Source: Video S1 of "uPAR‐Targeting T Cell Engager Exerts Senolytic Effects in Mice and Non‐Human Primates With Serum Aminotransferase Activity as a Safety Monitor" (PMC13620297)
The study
The authors build a bispecific T cell engager meant to link T cells (through CD3) to senescent cells carrying the surface protein uPAR (through the growth factor-like domain, GFD, of its ligand uPA). They test it in culture, in mice and in macaques.

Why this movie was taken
It is the negative-control recording of the culture test, paired with a movie using the full engager. HEL1 human fetal lung fibroblasts, made senescent by p16INK4a overexpression, are co-cultured with human T cells and 100 nM control protein, which binds CD3 but lacks the GFD. Green is probably EGFP, carried by the p16 construct in the fibroblasts; the paper does not state the movie's colours, and no T cell label is described. One panel. Methods: Opera Phenix Plus, 10x lens, maximum projection of 6 planes 2 µm apart, one image per hour for 10 h, T cell to target ratio 1:1. The file holds about 55 distinct frames, so the actual interval is uncertain. No printed clock or scale bar.

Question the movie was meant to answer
What happens to the senescent fibroblasts over time when T cells and the control protein are present?

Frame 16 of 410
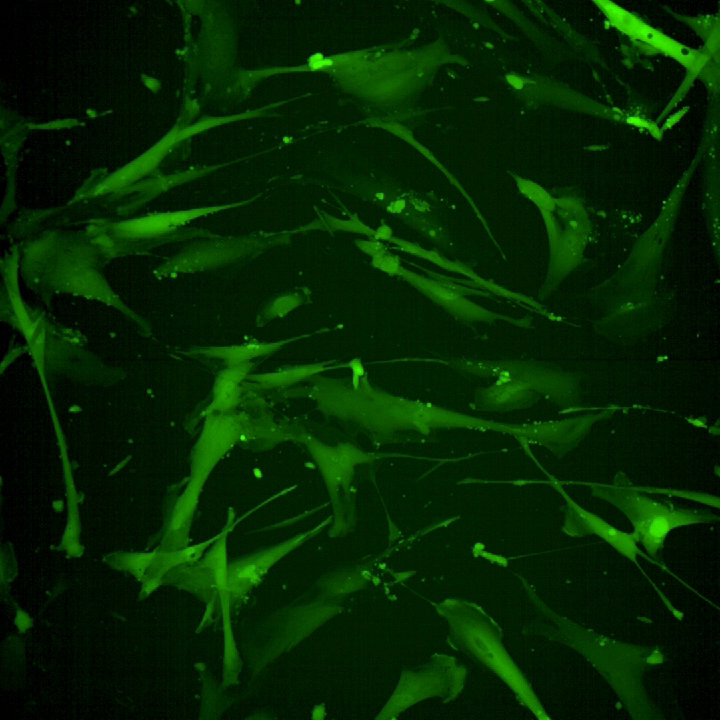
The senescent HEL1 fibroblasts begin the recording mostly alive and attached. They are spread flat or drawn into long spindles whose processes cross their neighbours, and they hold diffuse signal, probably cytosolic EGFP from the p16INK4a construct, which a cell with a ruptured membrane would soon lose. Brightness differs greatly between cells, probably reflecting construct dose and cell thickness. p16 blocks CDK4/6, keeps RB active and holds cells out of the cycle, so any loss of cells here would not be readily replaced by division.

The T cells share the dish at about one per fibroblast but carry no described label, so their position and contacts cannot be read. A T cell normally kills after its receptor complex is triggered at a contact, where it releases perforin and granzymes. The full engager should force that contact by joining CD3 to uPAR; the control protein holds CD3 but, without the GFD, cannot grip uPAR. The movie therefore tests whether T cells plus CD3 binding alone harm these fibroblasts.

Compact bright bodies and clustered fragments already lie on and between the spread cells. Some are probably remnants of cells lost during senescence induction or plating, but others look shed by living cells: the knobbly cluster left of the right-hand pair of fibroblasts is still tied to one of them by a fine strand, as a stranded tail tip would be. Later death must be judged against this starting level of fragments.

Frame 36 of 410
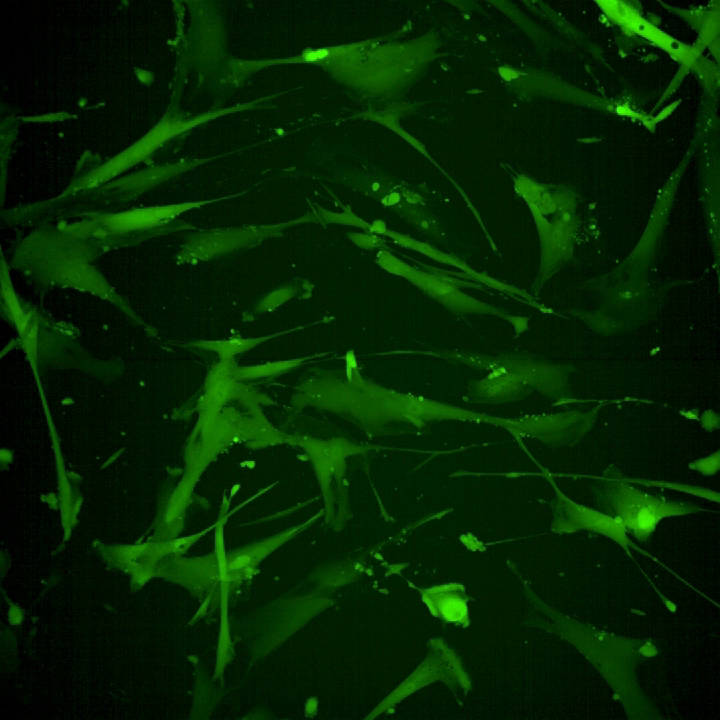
Most senescent fibroblasts stay spread, attached and filled with signal, so T cells plus CD3 binding alone have caused no general loss so far. They are still motile: a spindle in the central bundle has broadened one tip into a small lobe, as a fibroblast does when actin pushes out a new edge.

One fibroblast near the lower border behaves differently. Its long tail shortens first, then the cell draws up into a compact body with a bright round mass, while its ruffled front edge stays in place. Probably actomyosin contraction pulled in the rear as adhesions let go, and the thicker cell looks brighter. That fits either a strong tail retraction during migration or the early rounding of a dying cell. It keeps its signal, so its membrane is probably still intact. Without a T cell label, an attack cannot be separated from spontaneous stress.

Two rounded cells or fragments also appear at the right border and one then elongates, suggesting a living cell moving into view.

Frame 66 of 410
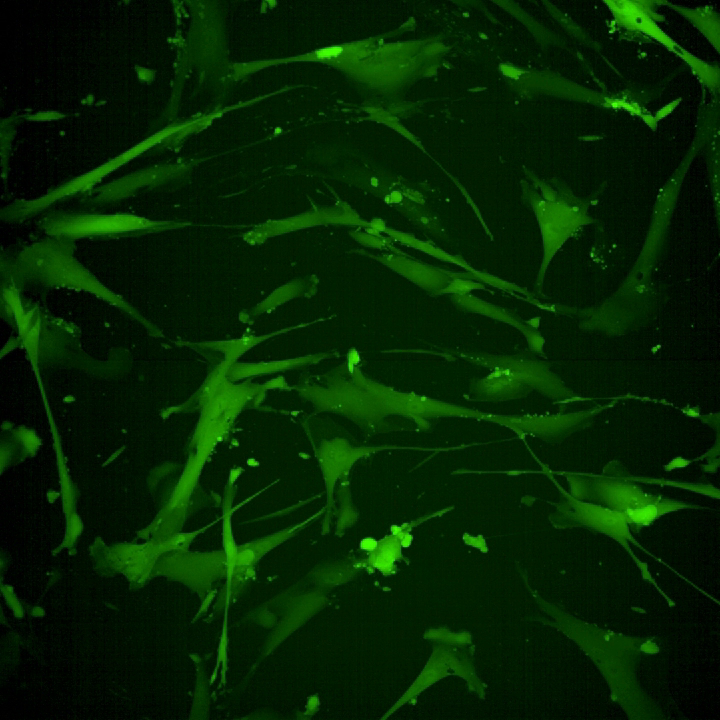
The fibroblast near the lower border contracts hard again and blebs, after first reversing its earlier contraction. It re-spread and lengthened into a thick spindle that shifted toward the fragments beside it, so the rounding noted before was probably tail retraction during movement, not the start of death. It then collapsed abruptly into a knobbly mass with bright rounded blebs. Blebs form when cortical actomyosin pressure pushes membrane off the cortex; in apoptosis, caspase-cleaved ROCK1 drives this [PMC8087448], but strongly contracting living cells bleb too, so shape alone does not say which this is. Retained signal argues against full membrane rupture. A T cell hit, spontaneous stress, phototoxicity or ordinary contraction could each explain it.

The other fibroblasts mostly stay attached and keep remodelling. In the left-central group, one cell withdrew a broad sheet that bridged toward its neighbour and straightened into a spindle, while that neighbour lost a thin side process. A cell in the central bundle pushed its tip farther out. One collapse among many motile cells is not general killing.

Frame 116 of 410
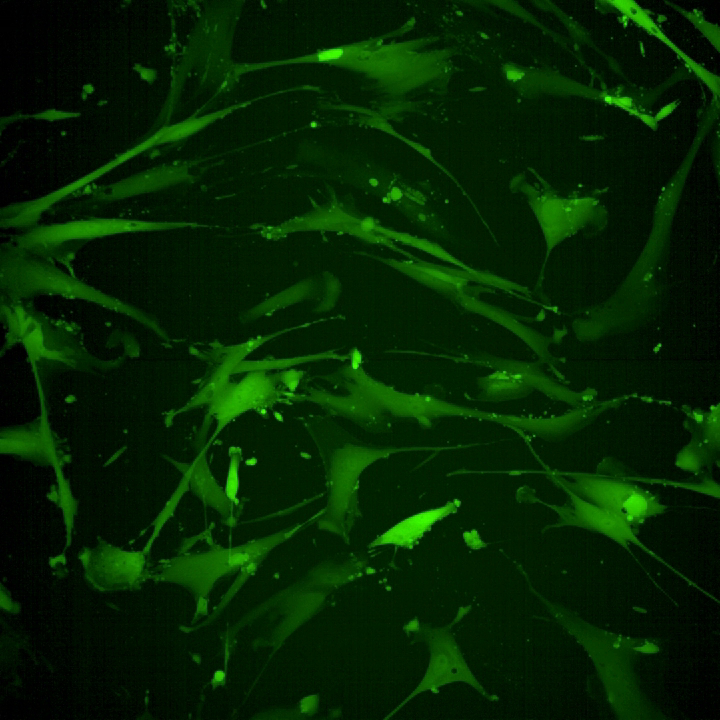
The fibroblast near the lower border recovers from its blebbing. Its blebs merge or shrink, leaving one cluster at the far tip, while the body re-spreads into a smooth, signal-filled spindle. A committed apoptotic cell would be expected to fragment. Instead, the cell probably rebuilt actin cortex beneath the blebs, pulled them back in and re-formed adhesions; bleb retraction is thought to work this way in other cells [PMC4632591], and transient nonlethal blebbing driven by Rho and ROCK is known in an astrocytoma line [PMC3179504].

Its neighbours show the same contractile cycle. The large left-central cell draws its body toward its upper end, reducing its broad rear to a thin tail. The narrow upright spindle shortens its long lower process progressively into a compact upper body, leaving a fine strand and a bright bead below, probably a retraction fibre with a stranded tail remnant. That cell now needs watching: it could be migrating or starting to round up.

No fibroblast clearly dies here, so T cells plus CD3 binding still show no general killing.

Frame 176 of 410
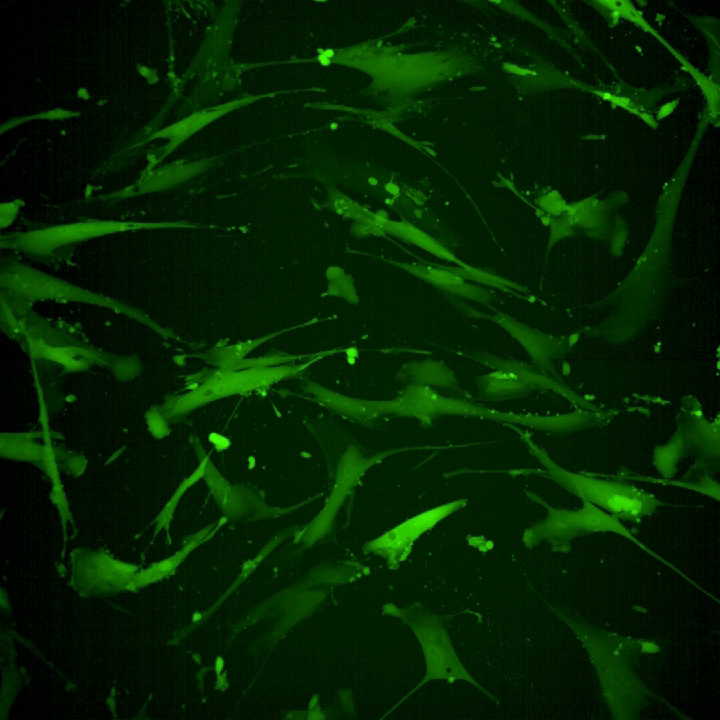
Most fibroblasts are migrating rather than dying, chiefly by releasing and pulling in their rears. The large left-central cell spreads a broad front from its lower left end, probably by actin-driven protrusion, while its thinned rear tail swells in its outer part, necks down near the body to a fine strand, and ends as a separate spindle still full of signal. The cell has probably left a piece of its own cytoplasm behind, though a second cell lying under the tail cannot be excluded. The small hooked cell draws in its tail early and stays compact. The triangular cell at lower left disappears as a broad sheet, while a narrow, signal-filled band now joins its rounded neighbour. Contraction fits better than lysis, though which cell owns the band is unclear.

Two bodies are death candidates. The narrow upright spindle becomes lobed, briefly lengthens, then condenses into a small bright body free of its lower strand. Near the upper border, a small bright body that had lain unchanged as a rod on a large fibroblast's process breaks into round lobes at the end of the interval. Both keep their signal, so rupture is unlikely so far, but apoptosis fits both, as do reversible blebbing or a shed fragment. The fibroblast near the lower border has lost its tip blebs, supporting recovery. General killing is still absent.

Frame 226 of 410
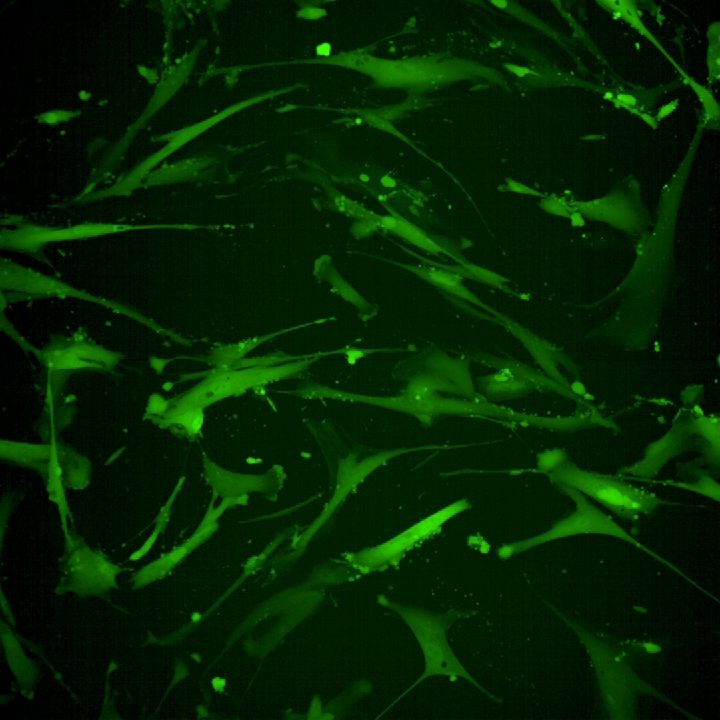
The large fibroblasts keep contracting and respreading instead of dying. The small hooked cell above the left-central group, compact before, stretches into a short two-ended band. The cell near the lower border bulges and blebs again at its end, then extends smoothly, so its blebbing again looks reversible. At lower left, the band I could not assign now belongs to a separate spindle: it thins away from the rounded cell, detaches and touches the dim cell above.

The two death candidates part ways. The compact body near the upper border gathers its lobes into one knobbly ball beside the fibroblast's process and does not respread, as a dying cell would, though it stays full of signal. The other compact body, probably the remnant of the narrow upright spindle, elongates as the large left-central fibroblast pushes out a broad lobe toward it. They touch, look joined, and the body ends as a bright patch at the fibroblast's edge. Fibroblasts are known to engulf dying cells [PMC5712531], so this may be uptake, but adhesion, a small living cell crawling in, or overlap in the projection fit too.

T cells plus CD3 binding still produce no visible general killing.

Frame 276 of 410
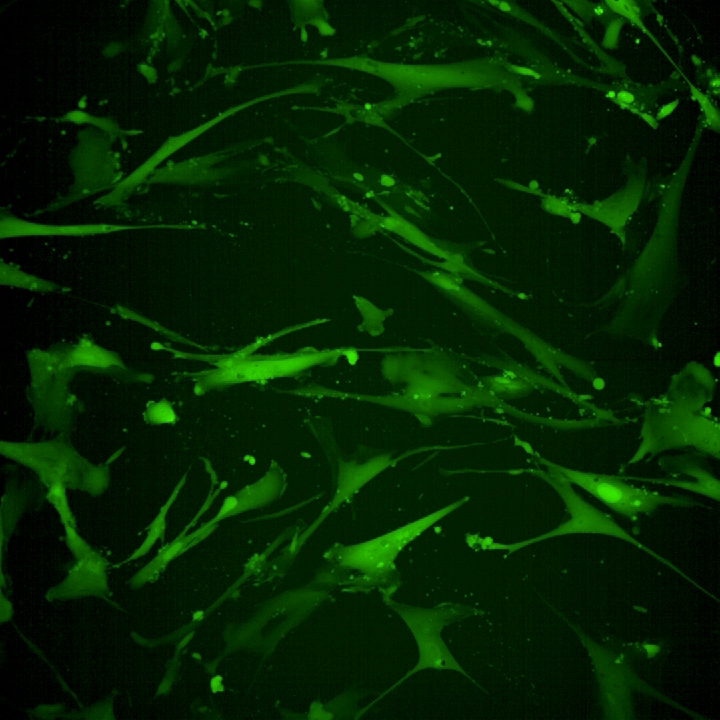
One small cell or fragment probably dies here, while the fibroblasts around it go on spreading and migrating. The knobbly ball near the upper border loses most of its brightness in a single step at the end of the interval, leaving a dim remnant in place. Abrupt loss of soluble EGFP fits membrane rupture after rounding and blebbing; detachment from the dish, leaving a piece behind, would look similar. A T cell hit or spontaneous death could each cause it.

The large left-central cell pulls its lower lobe up into a compact, brighter spindle, leaving a small blebbed body that then smooths into a blocky shape. This separation weakens my earlier suggestion of engulfment: the body probably only adhered or overlapped, though a torn-off piece of the lobe would look similar. At the left border, a fibroblast thins its long process to a thread, stranding an outer piece that stays full of signal. The small hooked cell bunches at its lower end, then puts out short points, a crawling step.

The dim fan-shaped cell releases its upper-left attachments, leaving branching strands, and narrows alongside the spindle it touches. A bright round bulge appears where they meet, perhaps a thickened cell body or early rounding. The bright spindle near the lower fragment cluster spreads a broad, ruffled end opposite a tapering tail, so actin protrusion and rear contraction still work. General killing remains absent under T cells plus CD3 binding.

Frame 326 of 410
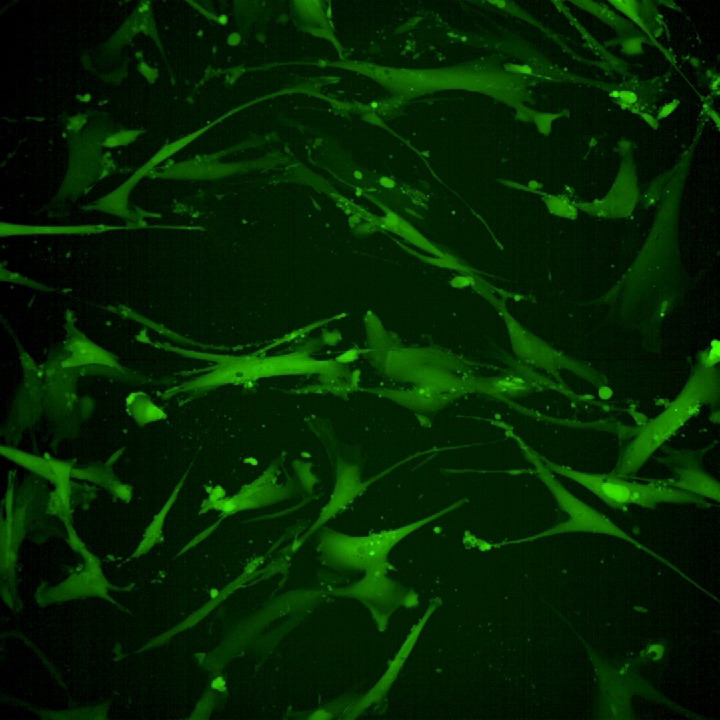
The fibroblasts remain motile and contractile, and the remaining death candidate now looks alive. The compact body beside the left-central cell forms a bright rim, becomes two-lobed, then shifts away as a wedge. Active edge movement suits a small living cell or a shed but still active piece of cytoplasm better than an apoptotic corpse, so I should no longer treat it as probable death.

The sharpest change is in the spindle below it. Its bright bulge, which I had thought might be early rounding, lengthens and flattens into the cell within the first part of the interval, so it was probably a passing thickening. Its broad, ruffled front keeps protruding while its long rear stays anchored, then the rear snaps inward late, forming a blebbed clump and leaving a thin strand. Stored actomyosin tension probably overcame the rear adhesions. Earlier blebs reversed, but this cell's recovery is not yet shown.

Nearby, lobes spread beneath the bright tapered cell as the forked cell it faced lets go and straightens, possibly contact-driven retraction. Near the upper border, only a faint trace of the ball that lost its signal is visible at first and then fades, with no respreading. A separate bright oval in the right-hand fibroblast persists, as it has since the start. No general killing is visible.

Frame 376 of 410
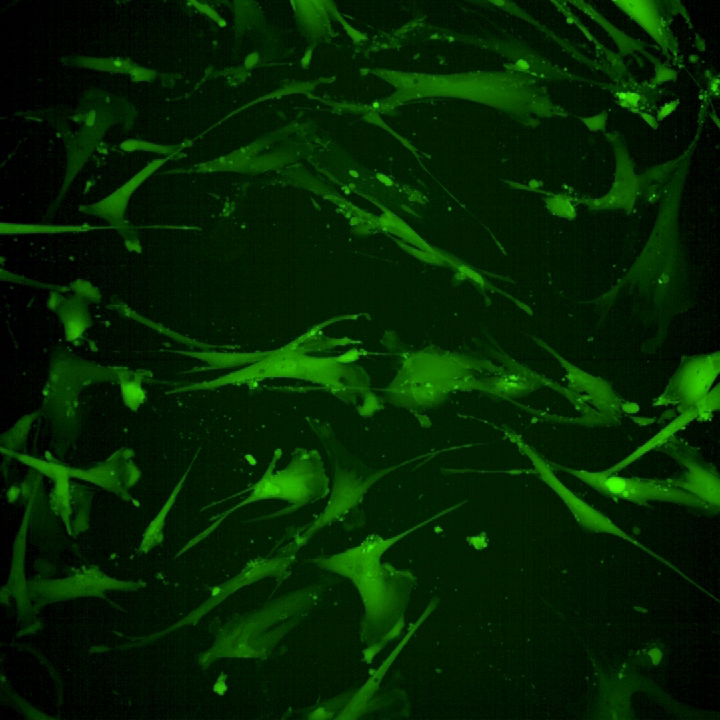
The spindle whose rear had snapped inward has recovered, so that clump marked a migration step. The blebs merge back into the body within the first part of the interval, then the front opens into a broad fan with a ruffled edge, probably branched actin pushing forward while thin rear fibres still hold. The bright tapered cell does the same, with its lower lobe growing into a wide lamella as its body shifts after it. The small wedge beside the left-central group reverses its broad edge, again behaving like living, contractile cytoplasm.

Tail release continues. The Y-shaped fibroblast in the right-hand pair lets go of the knobbly fragment cluster that its side arm had been touching, draws the arm in to a short stub and straightens into a spindle. The cluster stays where it was: it had lain there since the start, so this release did not create it and it says nothing of death now. Near the left edge, a bright cell lying over a dimmer one pulls up its rear and crawls off behind a broad front, leaving small pieces behind.

The bright oval in the right-hand fibroblast keeps its size while its host stays spread, which argues against rounding. No new lysis or general killing appears under T cells plus CD3 binding.

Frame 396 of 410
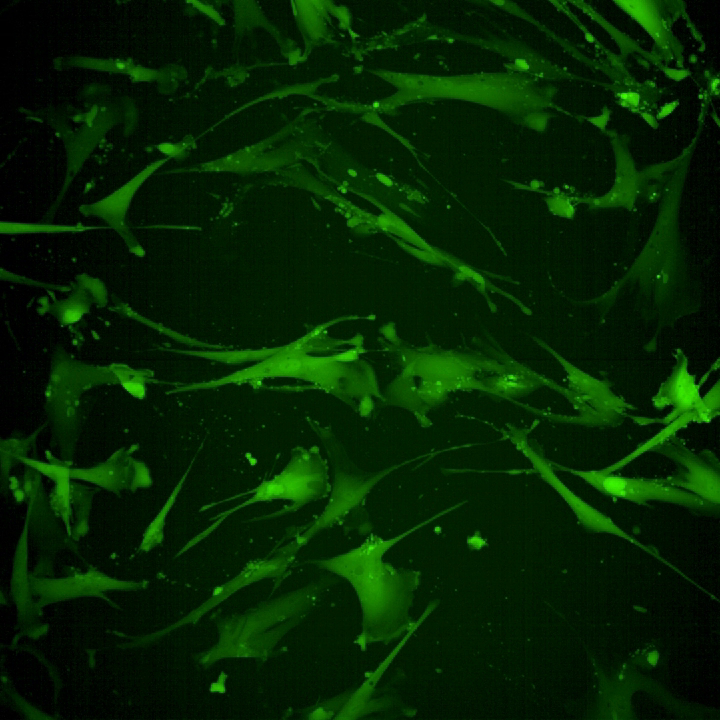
The senescent fibroblasts end as they began, mostly attached, full of signal and still reshaping. The interval holds a single new image followed by repeats, so the stillness afterwards is not cells stopping.

The bright cell at the right border shrinks from a broad sheet into a compact, spiky body, probably by actomyosin contraction. Its fate is open, though earlier contractions of large fibroblasts here usually reversed. The small hooked cell draws in its outer end, the spindle freed from its side arm pushes short lobes from its upper tip, and the tapered cell's lamella widens. The bright oval in the right-hand fibroblast persists with its host still spread, so it gives no sign of rounding.

At the left edge, the cell that had just crawled off its dimmer neighbour bunches its body behind two lobes, with small pieces strewn along its former rear. Debris left by retraction fits best, because its lobes are still extended, but early apoptosis is possible.

T cells plus CD3 binding still show no general killing. That fits a need for the GFD, but proving it requires the full-engager movie.

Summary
The p16INK4a-expressing HEL1 fibroblasts remain a mostly attached, signal-filled and motile population. p16 holds RB active and should block division; I saw no clear division in the frames examined. Their actin fronts spread while actomyosin pulls in the rears, so single cells repeatedly contract, bleb and respread. The fibroblast near the lower border collapses into blebs by frame 66, is smooth by 116, blebs again and is extended by 226. A spindle snaps in its rear by 326, then opens a broad front by 376. One small bright cell or fragment near the upper border does not recover: it breaks into lobes by 176, stays balled up, and loses most of its signal in one step between 266 and 276, the best death candidate here. At 396 most cells are still spread, though a bunched cell at the left edge and a shrunken one at the right have unknown fates. T cells, reportedly at 1:1, cannot be identified. The control protein should bind their CD3 but cannot grip uPAR without the GFD. The recording has about 38 time steps (frames 16 to 386, three of them repeats), so steps would be about 16 minutes apart if the run lasted 10 h; the stated hourly interval does not match.

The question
With T cells and the control protein present, most senescent fibroblasts persist, keep their signal and go on moving. The area of the field filled by signal stays nearly constant, 22% at frame 16 and 21% at 396. In the paired full-engager movie it falls from 24% to 10%, and fibroblasts there round up, break into granular pieces and do not respread. So T cells plus CD3 binding alone cause no general killing, and the contrast fits a need for uPAR binding through the GFD. The limits are real: each condition is one field, area is not a cell count, cells cross the field edge, no death dye is described, and T cell contacts and activation cannot be read. Bright pieces of broken cells persist in the engager movie, so retained signal alone does not prove life. A few deaths, like the one near the upper border, may occur here from T cells or spontaneously.

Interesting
1. Blebbing reverses in large fibroblasts (66 to 116, 326 to 376) but not in the small body near the upper border (176 to 276). Failure to respread, rather than blebbing itself, may mark death, so shape at one moment would overcount it. Confidence is high for the reversal, moderate for the death, low for causes. Test: image with a caspase-3/7 reporter and a membrane-impermeant dye, with and without T cells, adding a ROCK inhibitor.

2. Pieces of cytoplasm left by retraction keep their signal for many steps. The left-central cell's tail separates as a spindle by 176 and the left-border cell strands its outer process by 276; both pieces remain at 396. A wedge beside the left-central group even reshapes through 326 and 376. Senescent cells may shed cytoplasm that stays intact, possibly carrying uPAR that could divert an engager. Shedding is moderately likely; the tail spindle and wedge could instead be small cells, and their uPAR is a guess. Test: label nuclei, membrane and uPAR, then track each body from its origin.

3. A bright round to oval body persists in a right-hand fibroblast from 16 to 396 with little change in size after frame 66, while its host stays spread. It could be a thick cell body, engulfed material or an overlying cell; early rounding is unlikely. Confidence in its identity is low. Test: confocal stacks with membrane, lysosome and T cell labels.

